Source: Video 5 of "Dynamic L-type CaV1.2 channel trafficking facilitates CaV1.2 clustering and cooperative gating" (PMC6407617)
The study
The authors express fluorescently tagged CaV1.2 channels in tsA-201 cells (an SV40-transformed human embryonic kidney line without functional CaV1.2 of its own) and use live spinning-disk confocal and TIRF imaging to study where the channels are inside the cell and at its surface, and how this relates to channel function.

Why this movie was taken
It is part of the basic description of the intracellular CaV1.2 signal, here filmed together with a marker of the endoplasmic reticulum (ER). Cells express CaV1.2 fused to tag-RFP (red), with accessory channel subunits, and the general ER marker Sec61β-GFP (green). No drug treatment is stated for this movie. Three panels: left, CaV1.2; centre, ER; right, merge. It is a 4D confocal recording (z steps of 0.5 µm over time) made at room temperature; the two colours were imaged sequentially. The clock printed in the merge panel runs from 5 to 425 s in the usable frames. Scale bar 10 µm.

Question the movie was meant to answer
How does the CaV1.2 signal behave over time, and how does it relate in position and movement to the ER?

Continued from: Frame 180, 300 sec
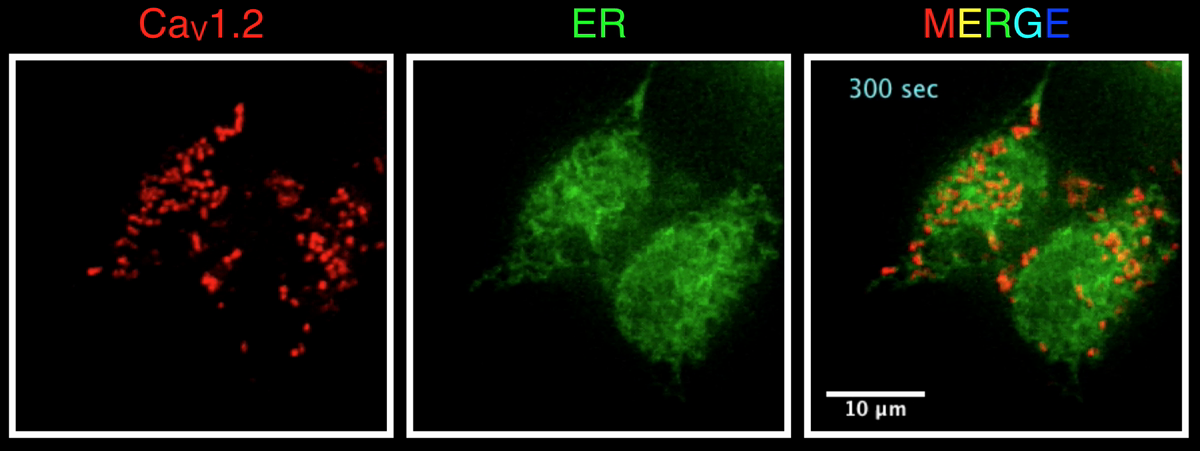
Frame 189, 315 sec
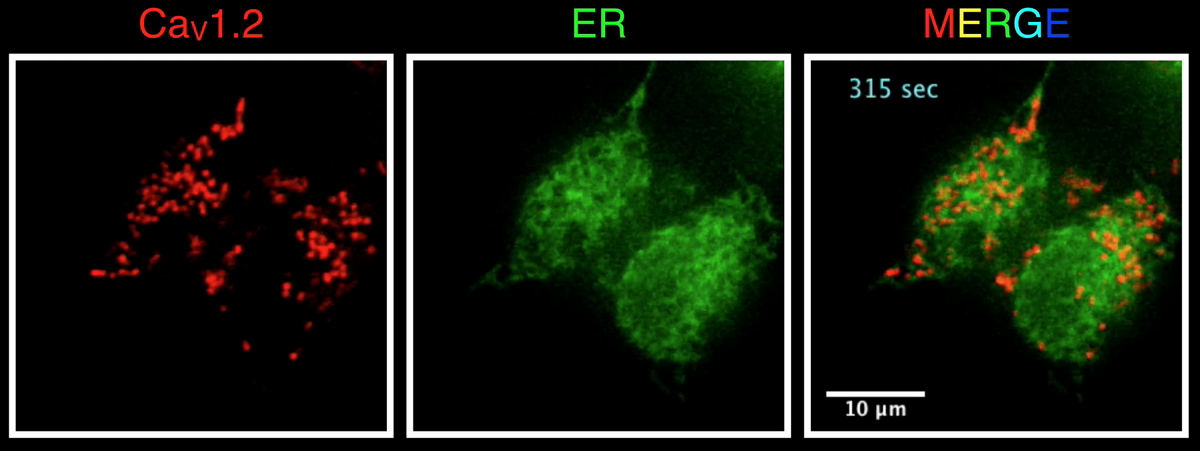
CaV1.2 compartments at the tip of the upper process resume outward movement after their long stall. The two groups touch at 305 s, the leading end holds through 310 s, and it then extends roughly 0.8 µm within about 5 s, stretching the tip group into a narrow file while the group behind stays put. A motor probably re-engaged at the front of the queue, which supports a reversible pause over permanent anchoring; nothing visibly leaves.

The loose cluster in the Sec61β-poor area keeps remodelling in place. It stays divided into an upper bar and a lower lobe, and the bar lengthens from 310 s. Its connected, shifting strands look less like separate vesicles than the puncta elsewhere, which would fit a tubular compartment. In the lower cell's flank, puncta fall into a diagonal band, then tighten mid-flank within seconds, again like crowding.

The rod at the upper cell's edge blurs and dims as the Sec61β strand beside it loses contrast, so their earlier joint brightening now looks more like a shared focal change than evidence of ER contact. The ER otherwise keeps its layout.

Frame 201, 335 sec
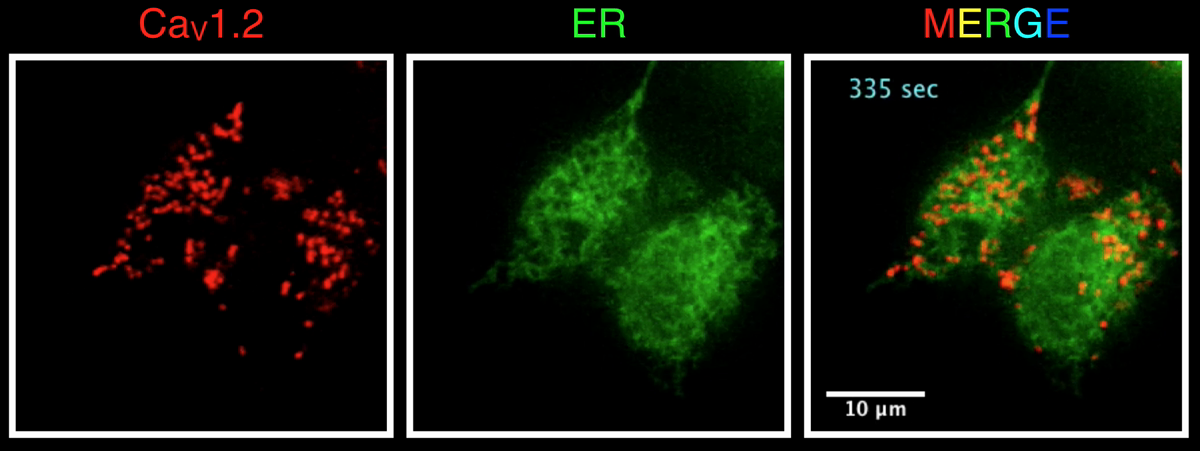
CaV1.2 compartments in the upper process lose the outward momentum seen at 315 s. The group behind the tip file stays a flat row through 325 s, packs into a compact cluster at 330 s and opens into a hook by 335 s without advancing, while the leading end gives back about 0.55 of the 0.8 µm it gained. The outward step was therefore another brief excursion, probably because motors disengaged or pulled in opposition.

Beside the upper nucleus, a rod about 1.5 µm long brightens abruptly at 330 s and is dimmer but still present at 335 s. A tubular carrier rising into focus could produce it. In the lower cell's flank, the mid-flank clump opens into distinct spots by 325 to 335 s, again like temporary crowding. The loose cluster in the Sec61β-poor area draws its bar and lobe together and is compact by 335 s.

Sec61β shows the upper cell's ER opening into coarser loops as the rod at its edge brightens into paired spots, again possibly a shared focal change. Dim ER mesh also lies near the loose cluster, so that Sec61β-poor area is not ER-free.

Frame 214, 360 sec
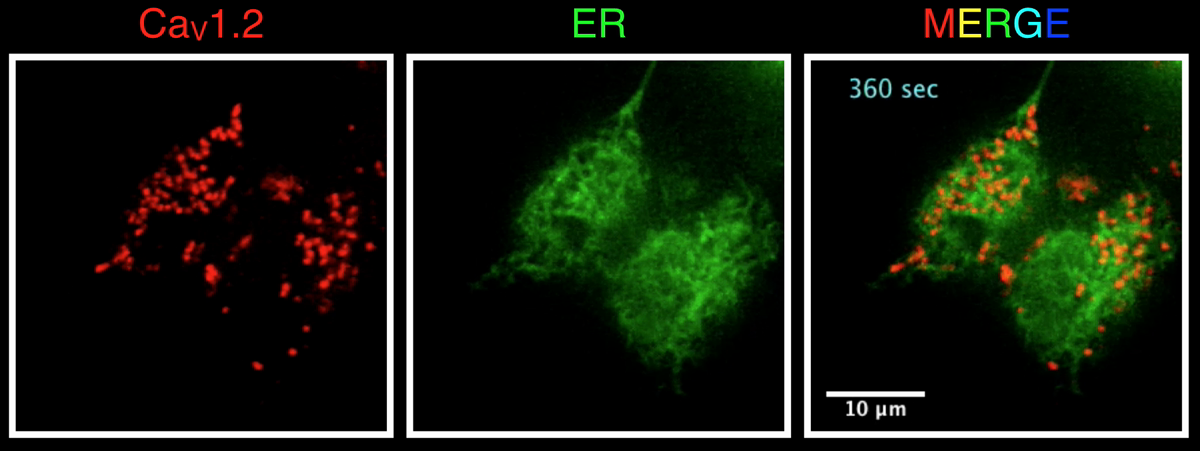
A CaV1.2-bearing compartment near the lower cell's pole makes one of the clearer runs so far. Its spot holds through 340 s, then travels about 1.7 µm along the cell edge toward the pole by 345 s and a further 1.2 µm by 350 s, at roughly 0.3 µm per second. It slips back a little and at 360 s lies about 2 µm from its start. That run and pause fit a brief microtubule motor run, though two spots exchanging focus cannot be fully excluded. Its neighbour shifts much less, so the cell is not simply drifting.

In that cell's flank, puncta fan into rows by 350 to 355 s and break into separate spots by 360 s, again like crowding. The paired spots between the cells stretch into a slanting rod, perhaps by tubulation or alignment on a track. The upper process stays stalled.

Sec61β shows a gap widening in the upper cell's lower ER and a clearer strand at the lower pole, possibly through focus. No comparable ER displacement accompanies the run, which favours independent movement, though a fine tubule could escape detection.

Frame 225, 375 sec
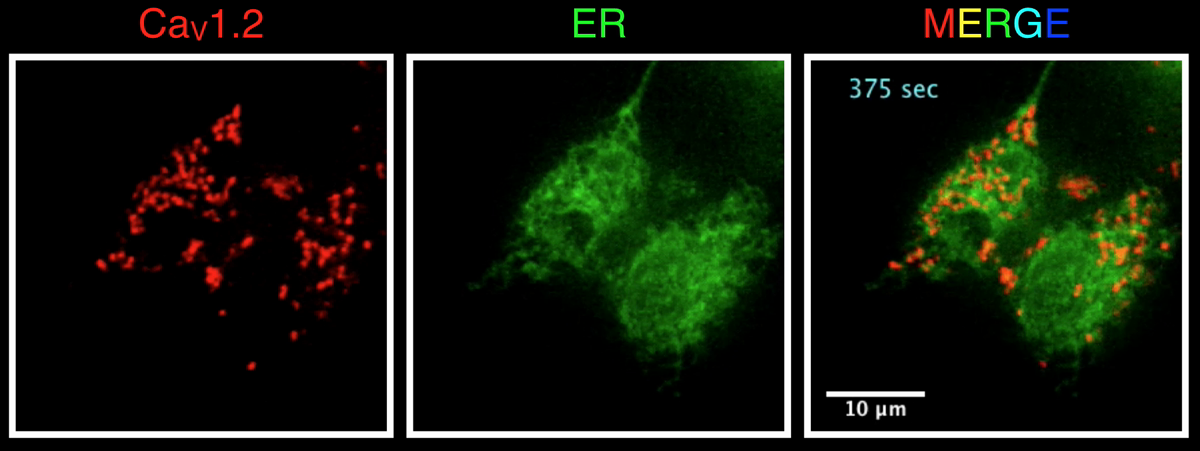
The CaV1.2 compartment near the lower cell's pole that lies closer to the flank now moves back toward the nucleus. It covers about 1.5 µm in steps between 360 and 375 s. It is not the earlier runner, which is the spot closest to the pole: that one slips another 0.8 µm back toward its starting point by 365 s, dims, and stays dim through 375 s, so part of its excursion is undone and it may also be leaving focus. Two neighbours moving away from the pole would fit minus-end transport, though in separate steps.

In the upper process, a punctum appears on the cluster's inner side by 365 s and the group packs into a compact triangle by 375 s. The tip barely moves, so traffic remains queued. Around the upper nucleus, crowded puncta open into curving chains by 365 to 370 s, probably reflecting shared tracks or available cytoplasmic space. Between the cells, the two clumps almost bridge, then compact separately, again like docking.

Sec61β shows the lower nucleus's outline and the upper ER gap more sharply, probably partly through focus. No ER shift matches the compartment's return, though fine contacts could be missed.

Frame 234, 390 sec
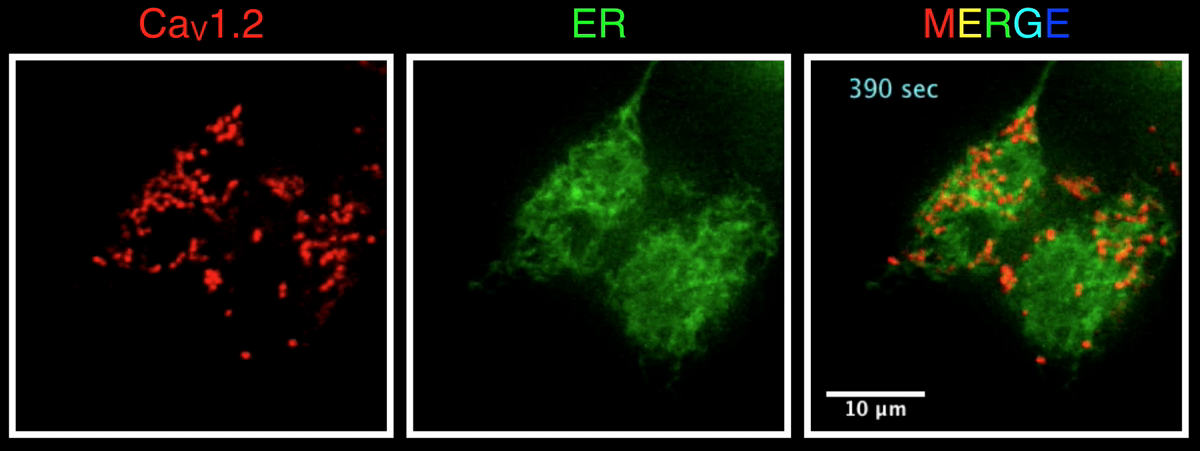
CaV1.2 compartments near the lower cell's pole now move in opposite directions. Between 380 and 385 s, the one closer to the flank shifts back toward the pole by about 0.9 µm, undoing much of its earlier return, while the spot closest to the pole, bright again, moves inward by about 0.8 µm. Both then largely pause. Cell drift or one shared focal shift could hardly produce opposed steps, so brief bidirectional runs on microtubules fit better.

Beside the lower nucleus, the slanting file breaks into two by 385 s. Its far piece moves slightly away and stands nearly alone by 390 s, while the nearer piece fades to a faint spot, perhaps joining the clump or leaving focus. Transfer remains unproven. The group just across from that clump opens into a beaded chain toward the lower-side process. The upper process remains stalled.

Sec61β shows mesh replacing the lower nucleus's outline, probably a focal change that could also explain the hazy spots in the lower flank. The ER forms no matching chain or shifts, again favouring largely independent movement.

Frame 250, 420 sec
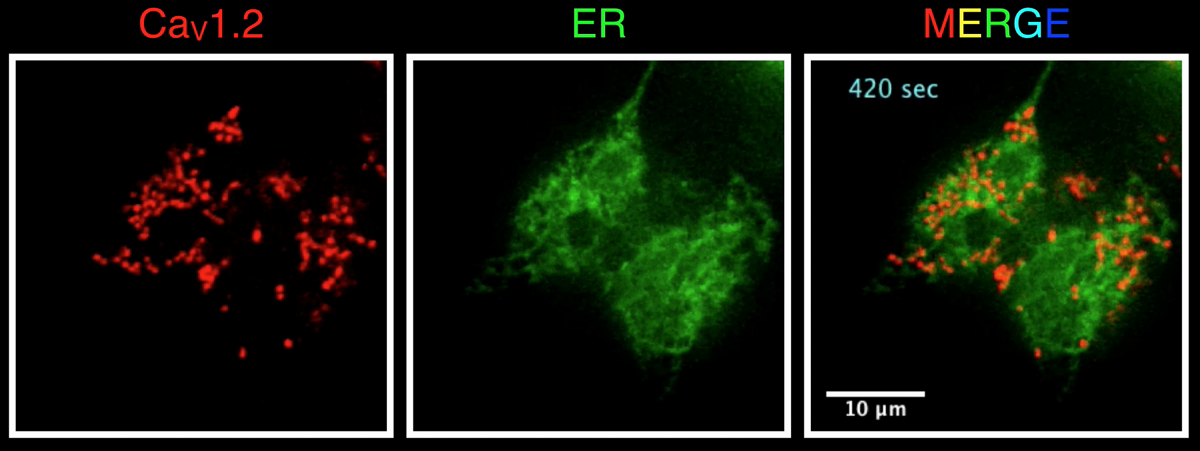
CaV1.2 compartments near the lower cell's pole stay nearly paused after their opposed runs. The flank-side spot shifts by less than half a micrometre and the one closest to the pole creeps about 0.7 µm inward over 30 s, far slower than its runs. Brief runs between long stops remain their pattern.

Beside the lower nucleus, the rod at the near end of the chain toward the lower-side process holds until about 405 s, while separate beads fill the chain, then loosens into a slanting group by 410 to 420 s. The neighbouring clump keeps its place, again suggesting adjustable crowding. In the flank, puncta spread out around 405 s and join into a branched mid-flank band by 415 to 420 s. The loose cluster in the Sec61β-poor area stretches and smears at 395 to 405 s, then compacts, through internal movement or a change in depth. The upper process stays stalled as its group rearranges.

Sec61β shows a rounder gap in the upper cell's ER and strands over the lower nucleus, perhaps partly through focus. The puncta form no matching pattern, so largely independent movement still fits best, without excluding fine contacts.

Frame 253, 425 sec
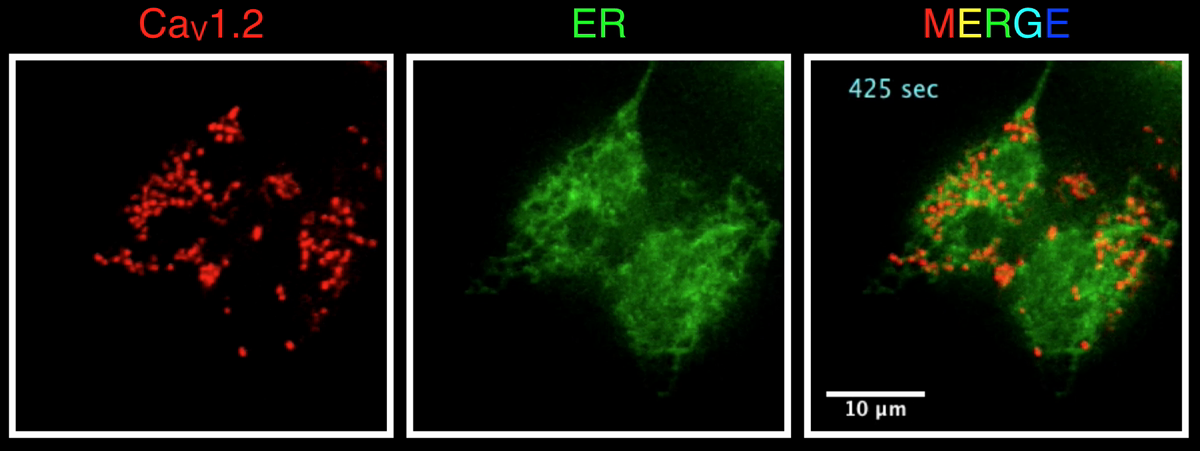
CaV1.2 compartments end the recording as they have behaved throughout, shuffling locally between pauses. In the lower cell's flank, the branched band loosens into more distinct spots. The loose cluster in the Sec61β-poor area opens into a ring-like arc, while beside the upper nucleus a short rod dims and neighbouring puncta form a hook. Beyond the flank's upper end, sparse spots appear 1 to 2 µm farther from it, through short runs or an exchange of spots in focus. The upper process and the spots near the lower pole remain almost still.

Sec61β still shows the rounded gap in the upper cell's ER, while the strands over the lower nucleus blur, probably partly through focus, without matching puncta changes.

Over seven minutes, visible CaV1.2 signal has risen by about 60% while Sec61β stayed nearly level, so more compartments probably entered the imaged planes or brightened. The intracellular channel pool looks like discrete compartments, probably vesicles making intermittent microtubule runs, largely separate from the ER. Their identity remains open, as do fine ER contacts and a dim channel fraction within the ER, and no delivery to the surface is seen.

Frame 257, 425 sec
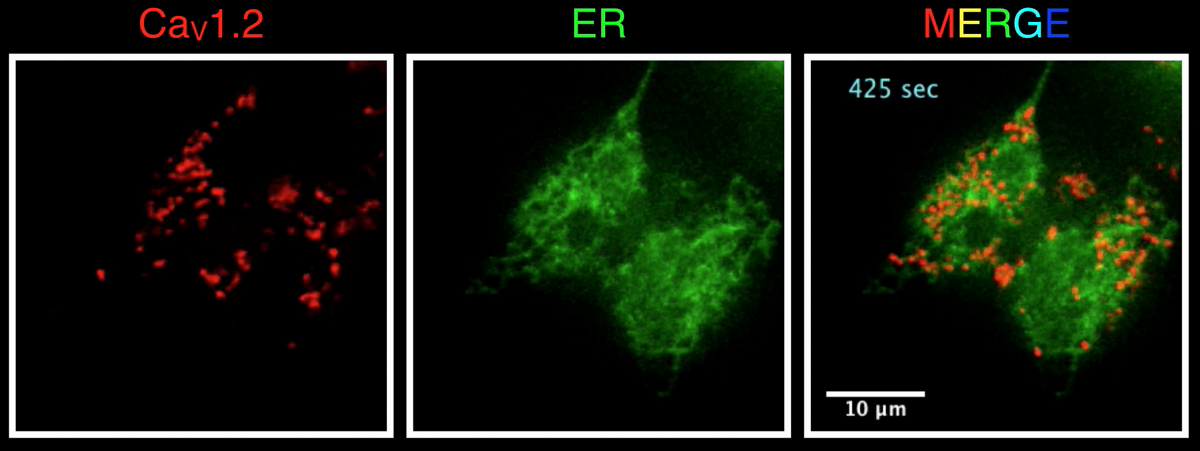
The cells show no new biological event here: the merge, still at 425 s, keeps every CaV1.2 punctum where it was, and Sec61β shows the same ER mesh. The separate CaV1.2 panel has returned to the arrangement of the first time point, with the tip of the upper process occupied farther out, fewer puncta in the lower cell's flank and one of the spots near the lower pole missing. It repeats the 5 s pattern beside a merge still showing 425 s, so it cannot be read as a sudden redistribution of channels. Set side by side, the two patterns do show what seven minutes changed: CaV1.2 compartments have drawn back along the upper process and gathered at the base of the lower-side process.

The conclusion therefore stands on the earlier recording: discrete CaV1.2 compartments, probably vesicles, shuffle locally with occasional short runs, largely independently of the ER's reshaping. Their identity, possible fine ER contacts and any delivery to the surface remain unresolved.

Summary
These tsA-201 cells hold much of their visible CaV1.2 in discrete intracellular compartments, probably vesicles, that share cytoplasm with a continuous, reshaping ER. Most compartments pause, jostle and regroup locally, with occasional short runs that suggest intermittent motor engagement. In the lower cell's flank, clumps repeatedly formed and dispersed within 5 to 10 s (for example 145 to 155 s), so they are probably crowded or docked compartments, not fused ones.

In the upper process, beads lined up by 70 s and formed a single file at 145 s. The leading end then fell back 1.8 µm between 195 and 215 s, met an outward-moving cluster by 255 s, and queued; a 0.8 µm outward step at 315 s was soon lost. By 425 s it lay about 3.4 µm nearer the cell body than at 10 s, so there was net return, not export. Near the lower cell's pole, one spot ran nearly 3 µm between 340 and 350 s and partly slipped back by 365 s; two moved oppositely between 380 and 385 s. No surface delivery was seen.

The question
The movie answers this partly. CaV1.2 behaves as mobile puncta whose rearrangements are mostly local, while Sec61β marks a mesh that does not copy their pattern. Sec61β is no brighter at the puncta than a micrometre or two away, and the ER scaffold outlasts the puncta pattern (correlation after 20 s about 0.76 against 0.59). The flank clumps split, and the runs at 345 to 350 and 380 to 385 s occurred, without comparable ER displacement. Sequential imaging and focal changes prevent exclusion of ER contacts, fine tubules or a dim channel fraction in the ER; elsewhere, ER tethers slow endolysosomes (PMC8316374).

Compartment identity and tracks are untested here. Microtubule motors are an inference from the runs: in tsA-201 cells, disrupting microtubules or actin largely halted vesicular CaV1.2 movement (PMC8197997), so actin may contribute, and in heart cells CaV1.2 is reported on early, recycling and late endosomes (PMC8197997). The final separate CaV1.2 panel repeats the 5 s pattern, and in every third frame that panel runs one 5 s step ahead of the merge, so only the merge gives reliable times.

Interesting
First, the two processes of the upper cell diverge. CaV1.2 compartments retreat along the upper process as its outer ER strand thins from about 1.6 to 0.8 µm, while CaV1.2 signal at the base of the lower-side process rises three- to fourfold. Process narrowing, cell shape change or microtubule polarity could explain this. I am fairly sure of the change, not its cause; test with microtubule and membrane markers, plus nocodazole.

Second, visible CaV1.2 signal rises about 60% and countable spots from about 75 to 104, while Sec61β stays within 10%. The loose cluster changes much less, which argues against a simple rise in display gain. Compartments may be entering the imaged planes; full z-stacks would test it.

Third, the loose cluster where Sec61β is sparse stays in place but remodels throughout as connected strands and lobes. It could be a recycling, Golgi or lysosomal hub, or part of another cell. Its persistence is clear, its identity is not; test with Rab11, Golgi and LAMP1 markers and a membrane dye.

Fourth, a rounded ER gap appears briefly in the upper cell at 155 to 165 s, returns by about 285 s and is clear from 360 to 425 s, with puncta near its rim. A vacuole or other large organelle could exclude ER there, but focus may contribute, so confidence is low.

